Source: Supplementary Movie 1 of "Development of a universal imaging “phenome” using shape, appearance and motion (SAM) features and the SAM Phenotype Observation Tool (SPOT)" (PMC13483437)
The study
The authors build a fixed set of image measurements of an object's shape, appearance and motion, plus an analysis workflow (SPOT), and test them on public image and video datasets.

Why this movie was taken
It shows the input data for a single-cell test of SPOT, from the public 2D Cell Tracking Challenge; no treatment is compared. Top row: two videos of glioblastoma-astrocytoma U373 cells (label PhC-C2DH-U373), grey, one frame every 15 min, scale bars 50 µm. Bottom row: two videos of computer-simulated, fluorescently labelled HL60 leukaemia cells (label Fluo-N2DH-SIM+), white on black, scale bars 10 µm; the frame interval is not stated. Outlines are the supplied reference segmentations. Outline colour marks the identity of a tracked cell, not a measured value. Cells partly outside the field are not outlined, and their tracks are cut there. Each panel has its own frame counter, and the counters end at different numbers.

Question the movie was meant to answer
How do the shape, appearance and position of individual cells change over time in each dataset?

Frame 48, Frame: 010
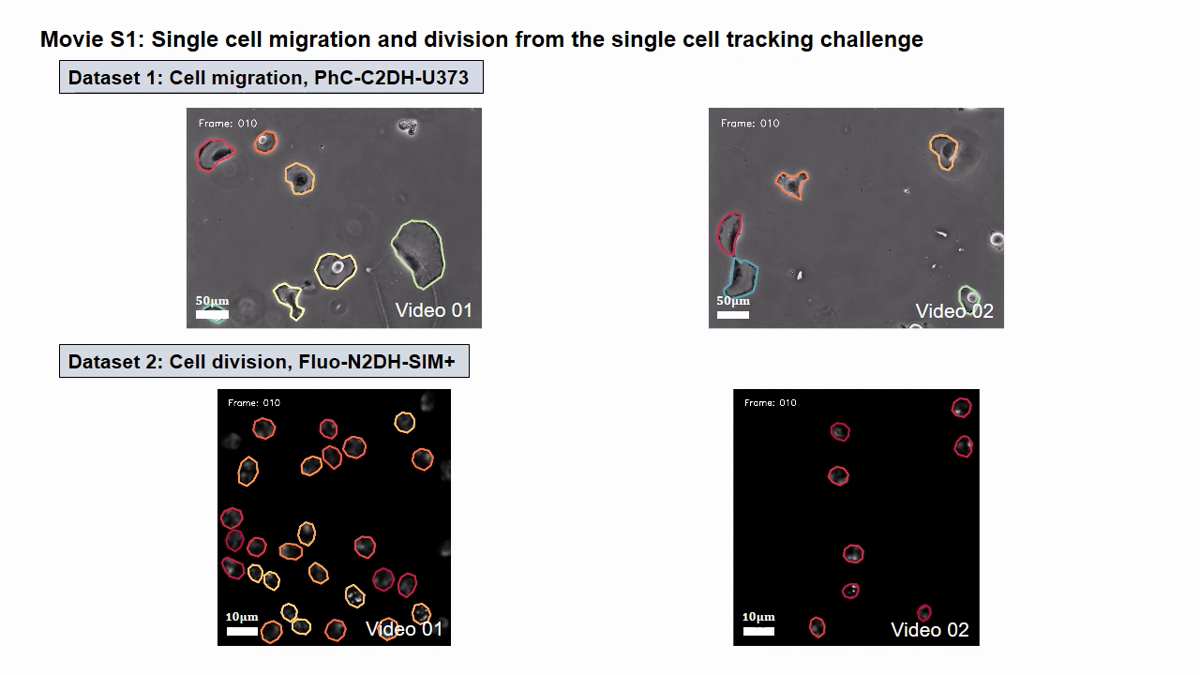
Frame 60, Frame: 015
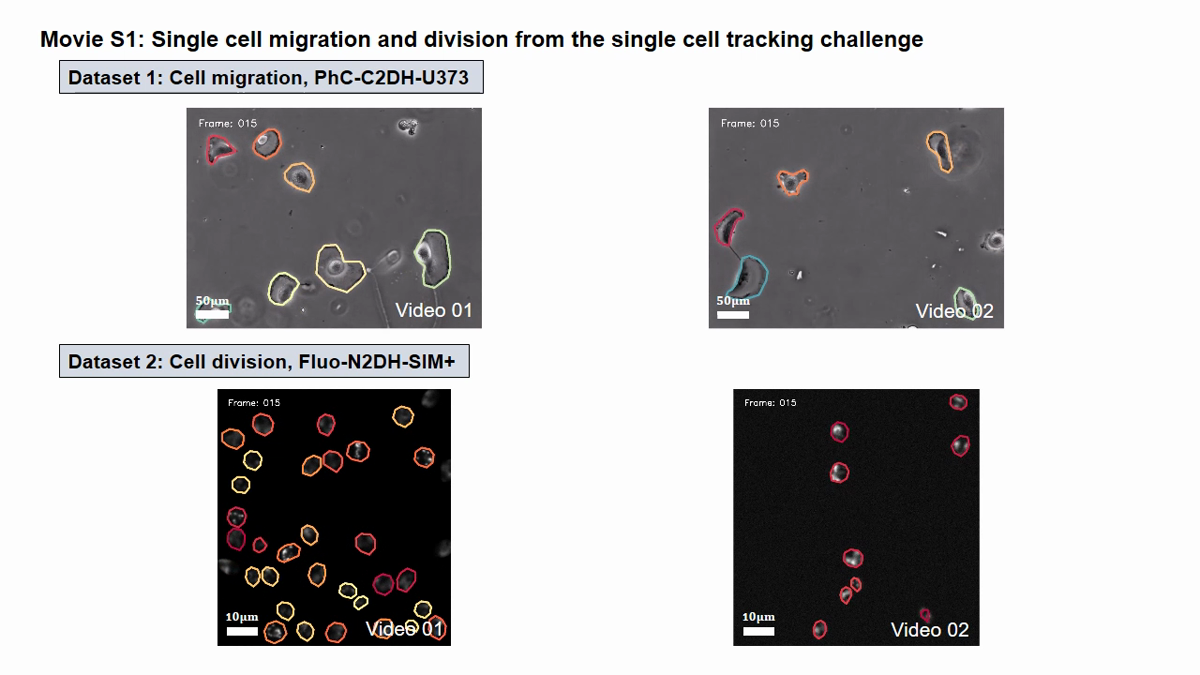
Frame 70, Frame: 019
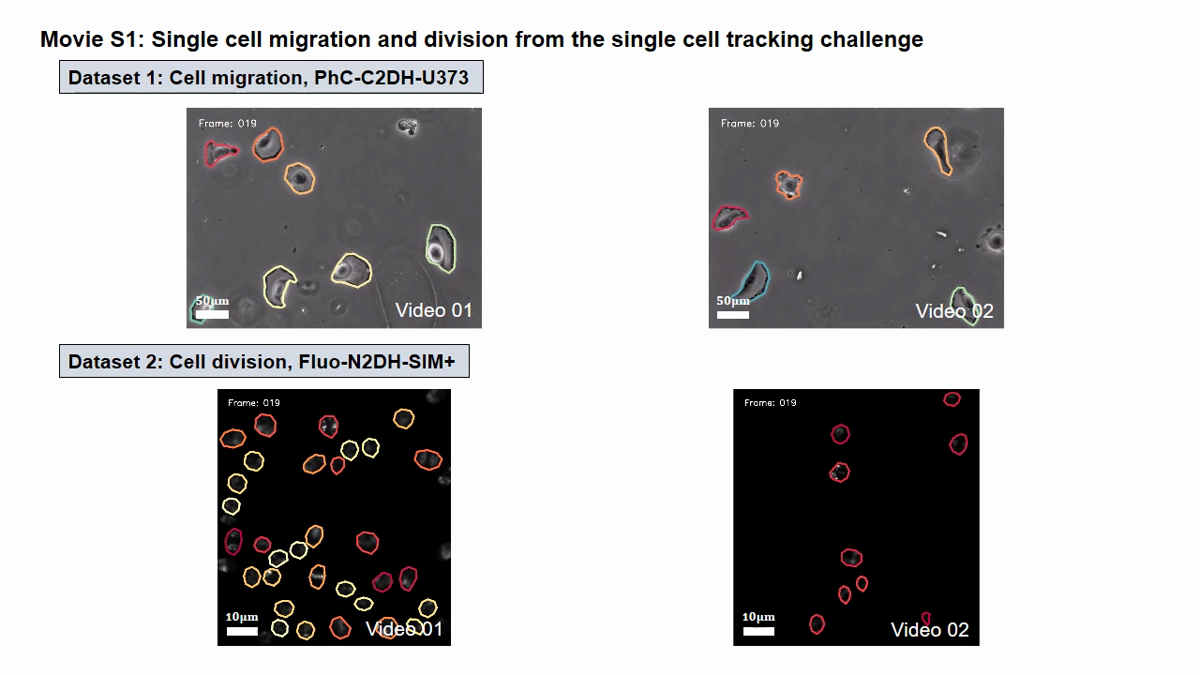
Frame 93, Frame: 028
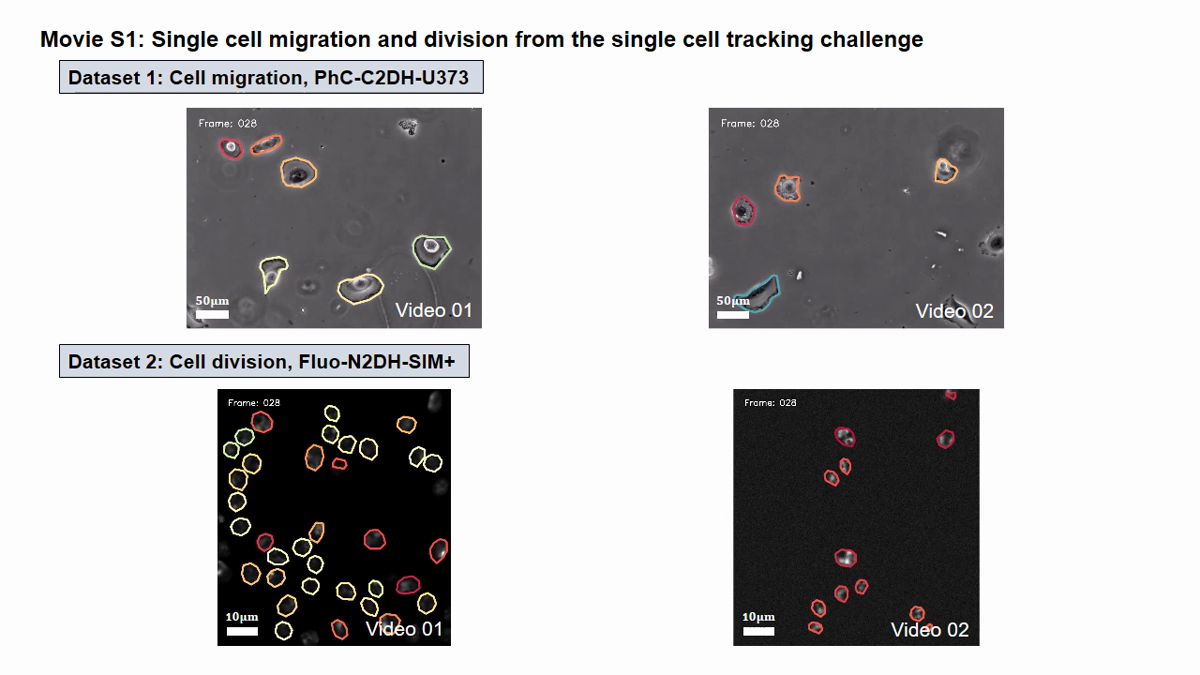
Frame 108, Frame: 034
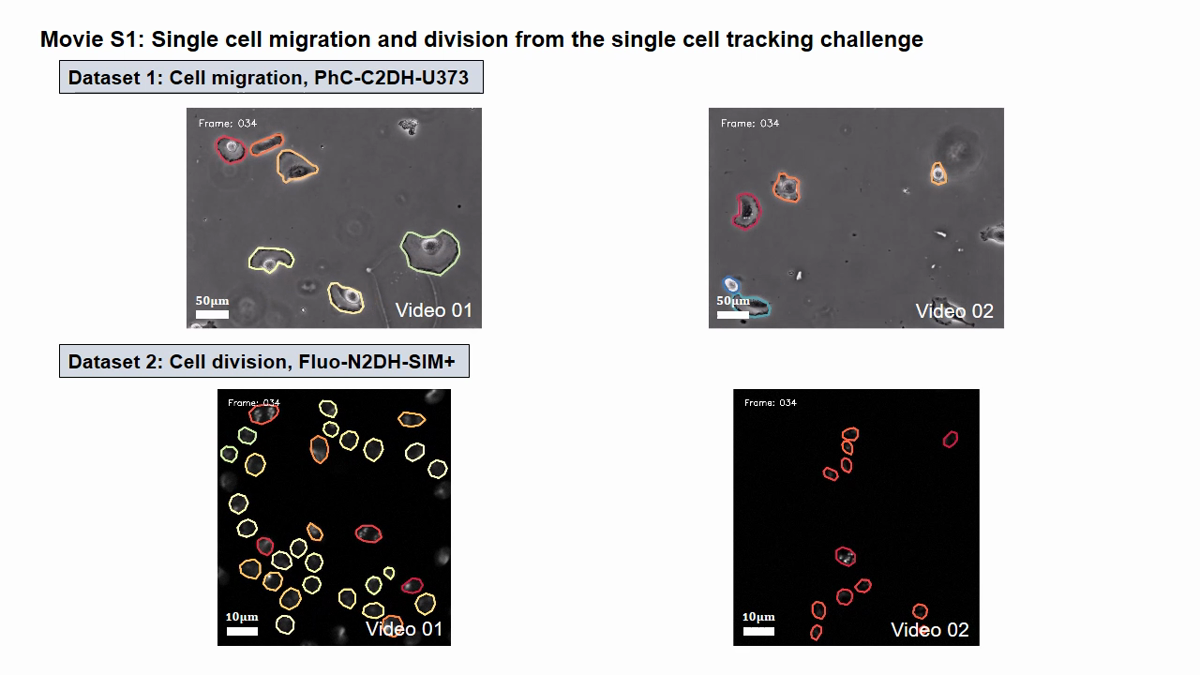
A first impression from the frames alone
Two separated U373 cells spread and contract in apparent antiphase. The two cells seem to alternate through much of the recording. At clock 15–28 the far-right cell narrows and compacts while its neighbour spreads. At 34–38 the far-right cell is broad while the neighbour narrows and rounds. At 44–50 the far-right cell collapses while the neighbour extends to roughly 80 µm. At 61 the far-right cell is about 80 µm across while the neighbour has lost its tail and is narrow. At 85–87 the far-right cell is compact and the neighbour is a broad crescent. At 95–100 the far-right cell is widening while the neighbour is compact. The pattern breaks at 104–114, when both are broad. They never visibly touch, so contact cannot explain it. Coincidence between two independently cycling cells is the leading explanation. Coupling through a deformable substrate or a diffusible signal is speculative. As I recall, the public dataset description says the cells were on polyacrylamide, which should be verified.

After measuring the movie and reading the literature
Two cells' size alternation looks like chance
Two separated brain-tumour cells swell and shrink slowly and are somewhat more often in opposite than in matching size states, but cells filmed in different videos, which cannot influence each other, can show equally strong opposite trends, so no link between the two cells is shown.

What is missing comes first: this is one pair of cells in one video, no other movie exists, and no test of mechanism is possible. The pair's antiphase does not survive allowance for how it was picked.

Both cells do change size greatly. The far-right cell swings between 1,331 and 6,066 µm2, with deep contractions near clock 26, 52 and 88 (26 and 36 frames, about 6.5 and 9 h, apart); the central cell swings between 848 and 3,519 µm2. Their outlines never come closer than 40 µm in 113 measured frames.

Antiphase is weak. The areas correlate at -0.40 and lie on opposite sides of their medians in 64% of frames. Six of the reader's seven windows hold at least roughly; the first fails, since both cells shrink by almost the same amount over clock 15-28. The largest correlation is a delay: the central cell follows 2.5 h behind, r = +0.69.

Taken alone the pair looks borderline real, with p of 0.027-0.04, and its sign is the same in every sub-window. But slow cycles leave about 15 effective samples, and the pair was one of 15. Surrogate cells with the same rhythms produce a pair this negative in 53% of trials, or 35% if only the nine nearest pairs count. Two other pairs in the video are more negative. Between videos, where influence is impossible, 2 of 12 reliable pairs are more negative and 5 of 12 are as strong in either sign. The reader's refutation test, 'no more negative than' such pairs, is thus met by the extremes, although 10 of 12 are less negative. The delay has P = 0.29 after the same correction, and two other pairs reach as much: the orange cells, 0.75, and a short between-video pair, 0.70. In favour of coupling, no full-length between-video pair reaches 0.69, and nearer pairs tend to be more negative, not significantly (P = 0.20).

The test is limited: a coupling of 0.5 would usually be missed. A weak link is therefore unproven rather than excluded. Keratocytes do interact without contact at close range, and cells on fibrin over long range, but not cells on linear gels unless very close. The substrate here was not confirmed.

Fig. 5 shows the far-right cell changing size and a cyclic population trajectory, but no pairwise comparison. My conclusion, inferred from these counts, is chance coincidence of two cycling cells, as the first reader suspected. More fields of view would be needed to say otherwise.

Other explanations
(1) Coupling through the substrate or a diffusible signal: about 6% together. Untested; traction imaging and perturbation cannot be done on this movie. For: consistent sign; lagged r = +0.69 with pairwise p = 0.009; no full-length between-video pair reaches 0.69 at any lag (largest |r| about 0.54). Against: P = 0.29 that one of 15 surrogate pairs reaches 0.69; another pair in the video reaches 0.75 (orange cells, lag 11, pairwise p = 0.085); a shorter between-video pair reaches +0.70 (73 frames). A 2.5 h lag is slow for elastic transmission (inference). (2) Shared driver such as focus or temperature: about 3%. Pair signs are mixed; background brightness and debris contrast correlate with far-right 0.35 and 0.07, with central -0.01 and 0.29; these weak values do not wholly exclude it. (3) Segmentation or edge artefact: about 3%. The area swings are visible in the images and outlines fit. (4) Direct contact: excluded for the drawn outlines in 113 of 113 frames measured; processes too thin to be outlined are not tested.

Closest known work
Nearest, PMC6396918 (opened, passages): pairs of keratocytes turn before touching when their substrate deformation fields overlap. Same: non-contact pair interaction. Differs: turning not area, minutes not hours, traction measured. PMC2711623 (opened, passages): cells on fibrin sense neighbours hundreds of µm away, but on linearly elastic gels only when very close or touching. PMC9395190 (opened, passages): contraction-extension cycles of about 8 min within single cells in 3D matrix. PMC5331102 (abstract only): long-range stress transmission in fibrous matrix, not on polyacrylamide. PMC10333123 (opened, passages): the benchmark; no hit for polyacrylamide, so the substrate stays unverified (earlier benchmark papers unavailable). What is left as new: nothing demonstrated; only an unproven delayed correlation in one pair.

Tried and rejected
Chroma-fill segmentation missed the pale green outline; replaced. Lagged correlation, nominal p = 0.009, rejected at 0.29 after 15 pairs. Time-reversing the central cell still gave max r = 0.60, p = 0.06. Nearest-pairs-only family was kinder to the finding (0.35 rather than 0.53) but does not rescue it. Positive control: injected coupling detected pairwise 78% at 0.5, 100% at 0.7. Video-2 track h0.08 has dropouts (jump of 1.34 log units); my first report called its pairs usable, corrected here.

